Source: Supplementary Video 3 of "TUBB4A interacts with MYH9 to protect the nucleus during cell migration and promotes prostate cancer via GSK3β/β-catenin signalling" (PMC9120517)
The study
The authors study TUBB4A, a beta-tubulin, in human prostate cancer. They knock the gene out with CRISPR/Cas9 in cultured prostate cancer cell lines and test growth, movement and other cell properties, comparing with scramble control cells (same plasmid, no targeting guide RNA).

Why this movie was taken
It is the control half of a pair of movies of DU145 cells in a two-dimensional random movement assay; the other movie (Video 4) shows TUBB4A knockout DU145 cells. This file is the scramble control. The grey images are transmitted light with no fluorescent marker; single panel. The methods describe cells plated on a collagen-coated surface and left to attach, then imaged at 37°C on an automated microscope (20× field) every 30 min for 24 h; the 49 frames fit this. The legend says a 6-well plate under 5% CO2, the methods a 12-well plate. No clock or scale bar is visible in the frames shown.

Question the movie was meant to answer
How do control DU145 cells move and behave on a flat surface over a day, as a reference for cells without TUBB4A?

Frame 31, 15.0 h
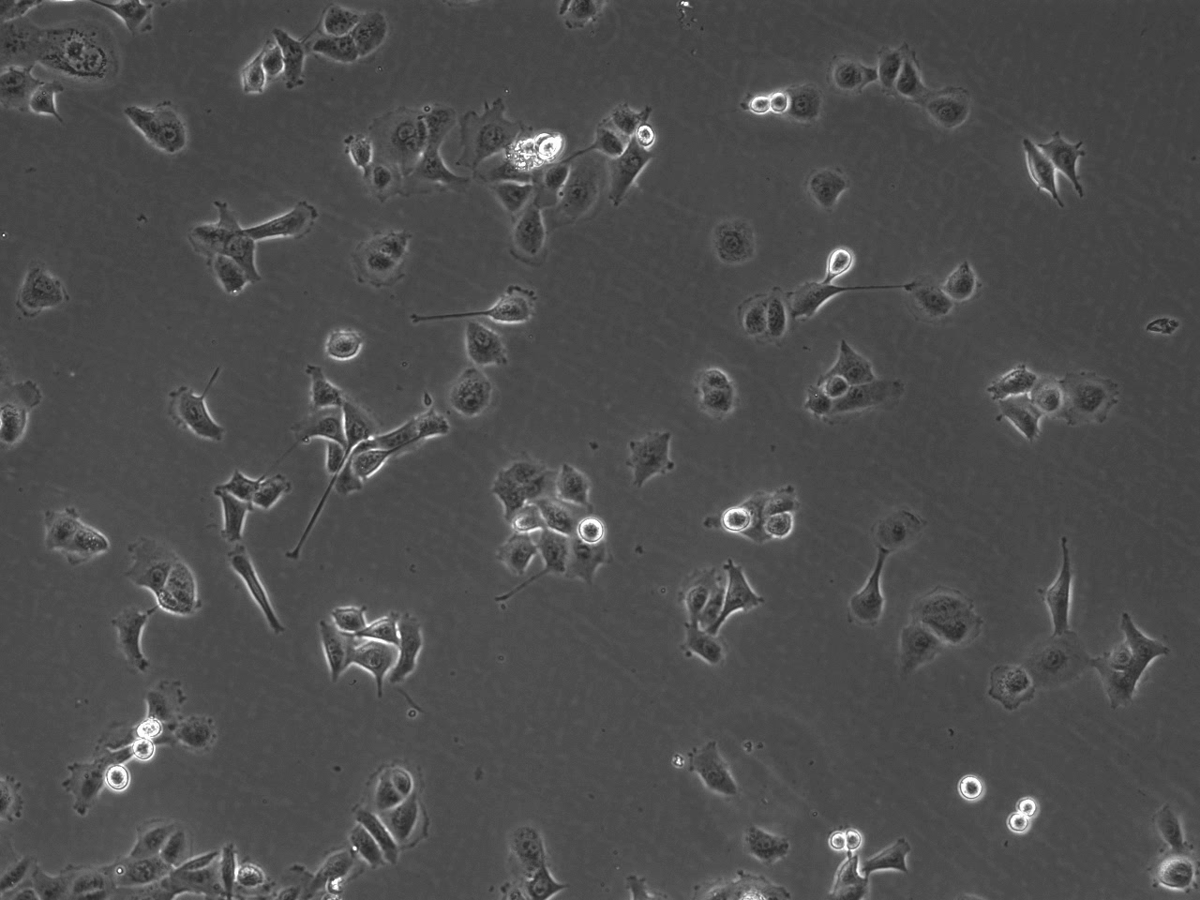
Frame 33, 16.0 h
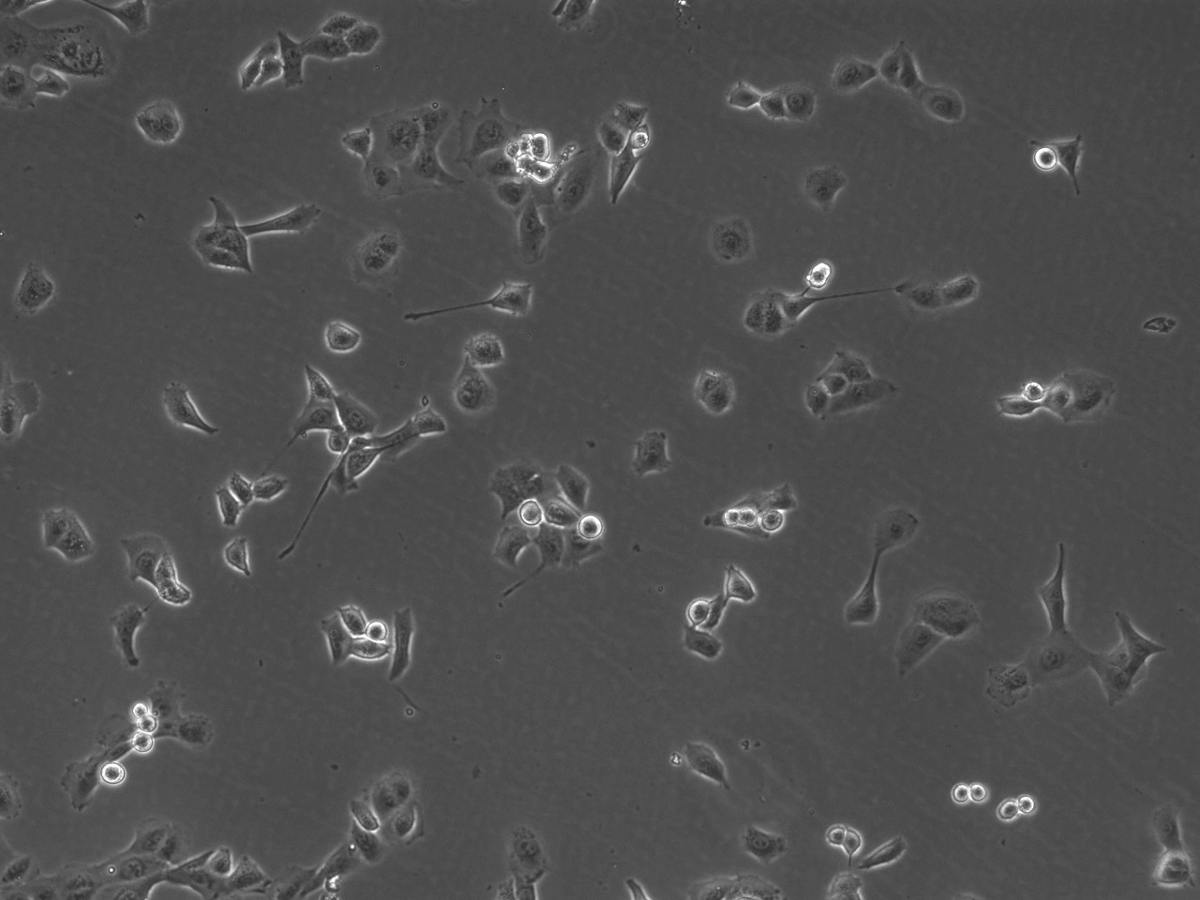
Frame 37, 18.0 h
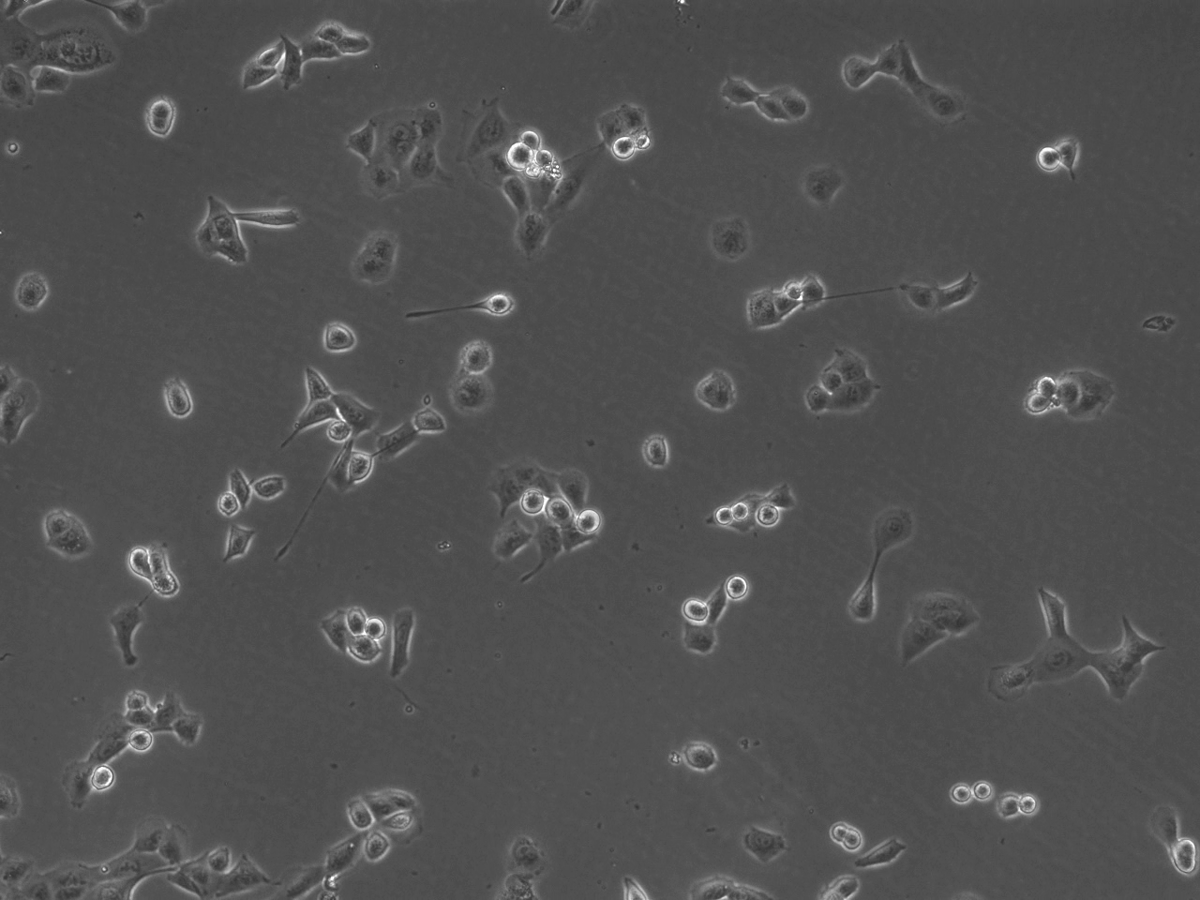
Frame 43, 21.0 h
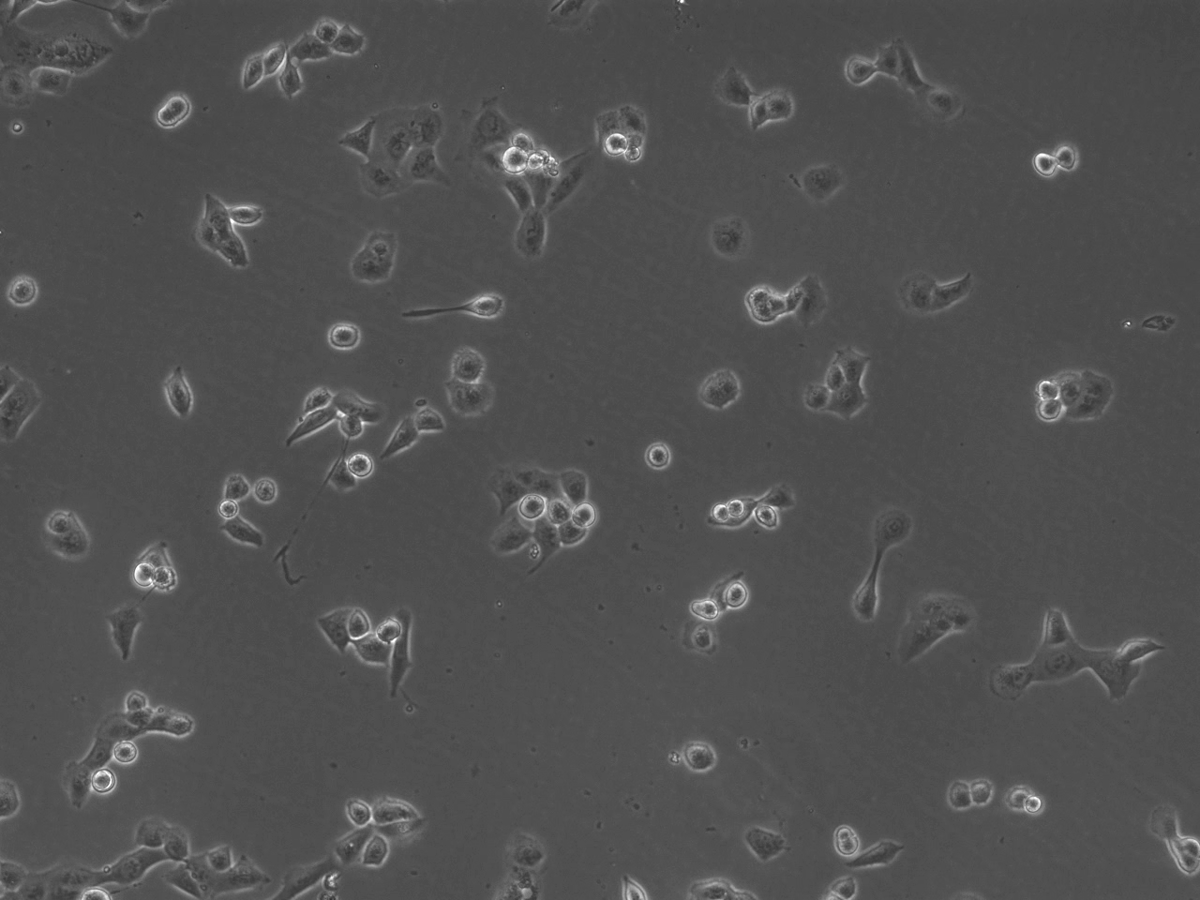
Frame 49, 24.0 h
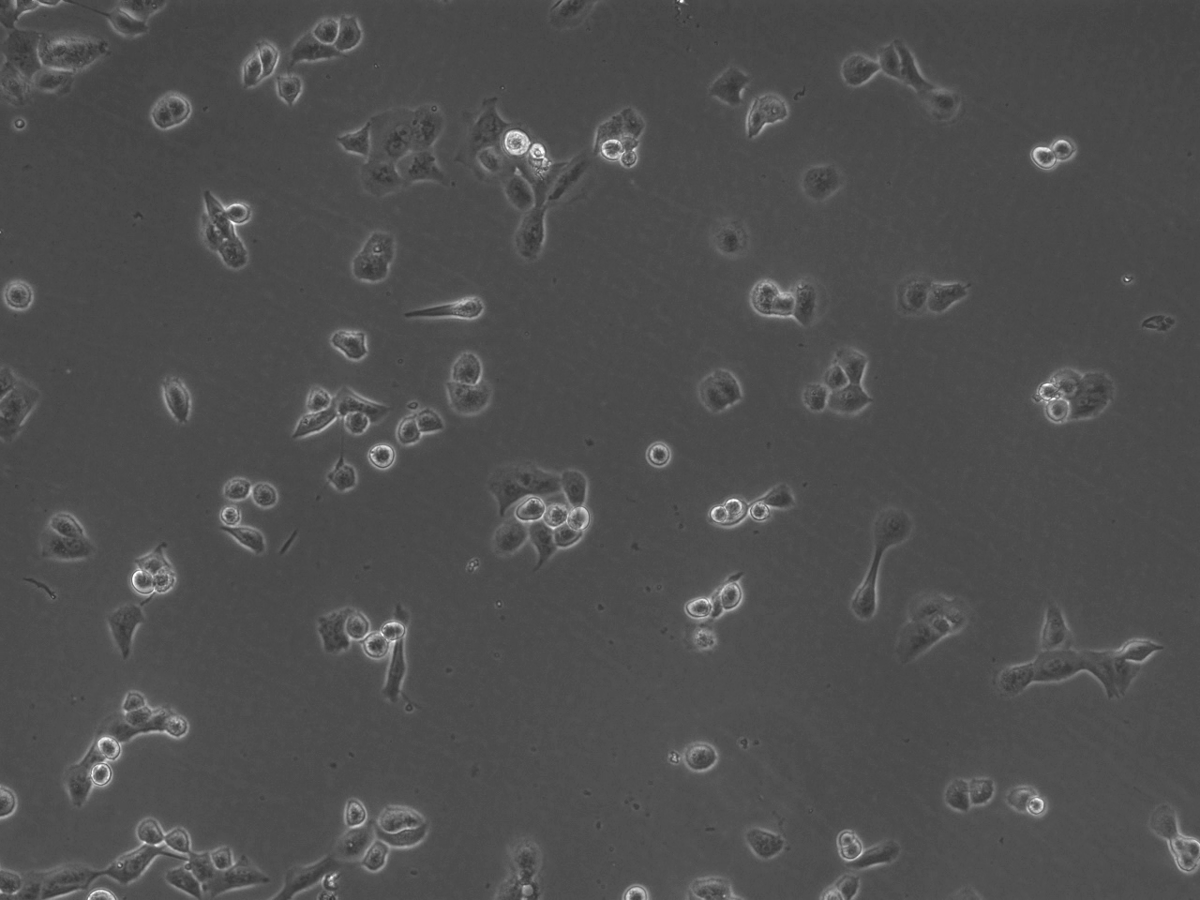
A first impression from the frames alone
Protrusion, travel, retraction and cleavage slow together after about 15 h without mass death. Seen: after 15 h successive frames become much more alike, flat cells shrink to smooth ovals, tails persist and clear cleavage becomes rare, yet few cells fragment and some slowly re-spread. Stuck debris loses contrast and the field shifts near onset. Earlier notes report the same onset in the paired knockout film but not the PC3 control. Inference: a shared environmental disturbance such as cooling, pH drift or evaporation slowed several processes at once. This matters because a 24 h mean would mix two physiological states and weaken a genotype comparison.

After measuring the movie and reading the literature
Shared rig disturbance slowed both movies after 15 h
At about 15 hours both DU145 films (control and knockout) shifted, lost contrast and slowed at the same frame while neither PC3 film did, which points to a disturbance of the microscope setup, possibly cooling, though its cause was not tested.

What could not be tested comes first. There are no temperature, gas or focus logs, nobody cooled or rewarmed these cells, and my attempt to detect plate contraction within the field was too noisy. The cause is an inference.

What is seen is firm. In 2 of 2 DU145 random-movement films, control and knockout, cells slow from frame 31 (15.0 h). In 0 of 2 PC3 films do they. Control displacement falls from 2.92 to 0.80 pixels per half hour and knockout from 1.36 to 0.63. Contrast falls too. Matched blur explains little of the control's rise in frame similarity (0.44 to 0.58, observed 0.9), but over half of the knockout's (0.73 to 0.84, observed 0.92). The behaviour of single cells supports real slowing: one early daughter pair was flat within about two hours, whereas 3 of 3 pairs cleaved at 14.0-15.5 h were still round at 17.5 h, and one remained so at 24 h.

Several measurements are weaker than the first reader's account. Control shape medians barely change. Bright-round episodes fall, but knockout was already falling, PC3 falls mildly, dwell times do not lengthen, and dimming biases the count. Cleavage itself was not counted. Control cells were also slow in the first hours, so the earlier period was not steady.

The best evidence for an outside disturbance is not cellular. Stuck specks jump in both films at frame 31, by different amounts, then relax over 0.83 and 0.79 hours. Crowding, genotype or exhausted medium would not do that. PC3 cells at similar coverage speed up. But both affected films are the same line and probably one run, so this is likely one event seen twice.

Heat loss fits best because plate movement relaxes gradually while cells slow without mass death. Against it, early drift has the same x direction, y moves oppositely in the two fields, contrast relaxes more slowly than position, and nothing recovers. Gas or humidity failure, or a knock with refocusing, remains possible. I put a shared disturbance at 90% and heat loss at 55%.

Fig. S3, the only figure of this assay, shows stills. The passages found say only that knockout cells were slower, at 37 degrees. Cooling is already known to slow migration of other cells (PMC3470995). In this one pair of fields the control-to-knockout ratio is 2.03 before and 1.33 after, so pooling dilutes rather than creates the difference. This is an artefact: analyse frames after 30 separately.

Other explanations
1. CO2/pH or humidity loss, without heat loss leading (about 25%). For: rounding, slowing and contrast change are compatible. Against as sole cause: does not readily explain a shift of up to 26 px with 0.8 h relaxation. Cannot be excluded.
2. Mechanical knock, lid opening or focus slip as the main cause (about 10%). For: abrupt two-frame jump; contrast loss accounts for part of the correlation rise, more than half in the knockout. Against: relaxation lasts hours and delayed re-spreading is visible in 3 of 3 control pairs followed.
3. Density or contact inhibition (about 2%). Against: same frame in 2 of 2 wells; covered area falls; PC3 at similar coverage (up to 0.36) moves 1.44 to 2.08 and 1.63 to 2.20 px per step.
4. Phototoxicity or exhausted medium (about 3%). Against: gradual causes do not move specks; 2 of 2 PC3 films at the same interval do not slow. Light dose was not measured.
5. Contamination (about 3%). Specks seemed to rise with a noise-scaled threshold (20 to about 70), but a fixed threshold shows a fall (163 to about 90). One worm-like drifting object, frames 40-49, is unidentified, probably debris.
6. Duplicated frames: none in the main movie. A DU145-specific response at 15 h (about 1%) would not move specks.

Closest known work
Nearest opened: PMC3470995 (by passage): 29-33 C hypothermia reduces microglial migration in Boyden and wound assays. Same direction of effect; different cell type and deliberate cooling.
PMC11362064 (by passage): microscope incubators often fluctuate in temperature, and pH change can alter cell shape. Same class of problem; a device paper.
PMC7406032 (by passage): EVOS with on-stage incubator; no comparable failure in the passages found.
PMC9120517 (source, by passage): same movies; event not found.
PMC12738901 (search abstract only, not opened): label-free mitotic timing as a stress read-out, for light.
Left as new: only that this particular pair of films contains an apparently unreported disturbance. No new biology.

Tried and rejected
Contrast loss as full cause: rejected for the control (0.58 against 0.9), only partly for the knockout (0.84 against 0.92). Bacterial bloom: rise vanishes with a fixed threshold. Density: PC3 does not slow. Repeated frames: none in the main movie. Within-field contraction: unresolved, quadrant noise 0.5-1 px. Dwell time of bright rounds: control medians 0.75-1.0 h in all periods, so no support for slow mitosis; the detector loses dimming cells. Control shape medians give little support for shrinkage. PC3 frame 1-2 steps (42 and 29 px) coincide with a brightness change and are ignored. Not run: cleavage counts, tracking noise floor, death counts.

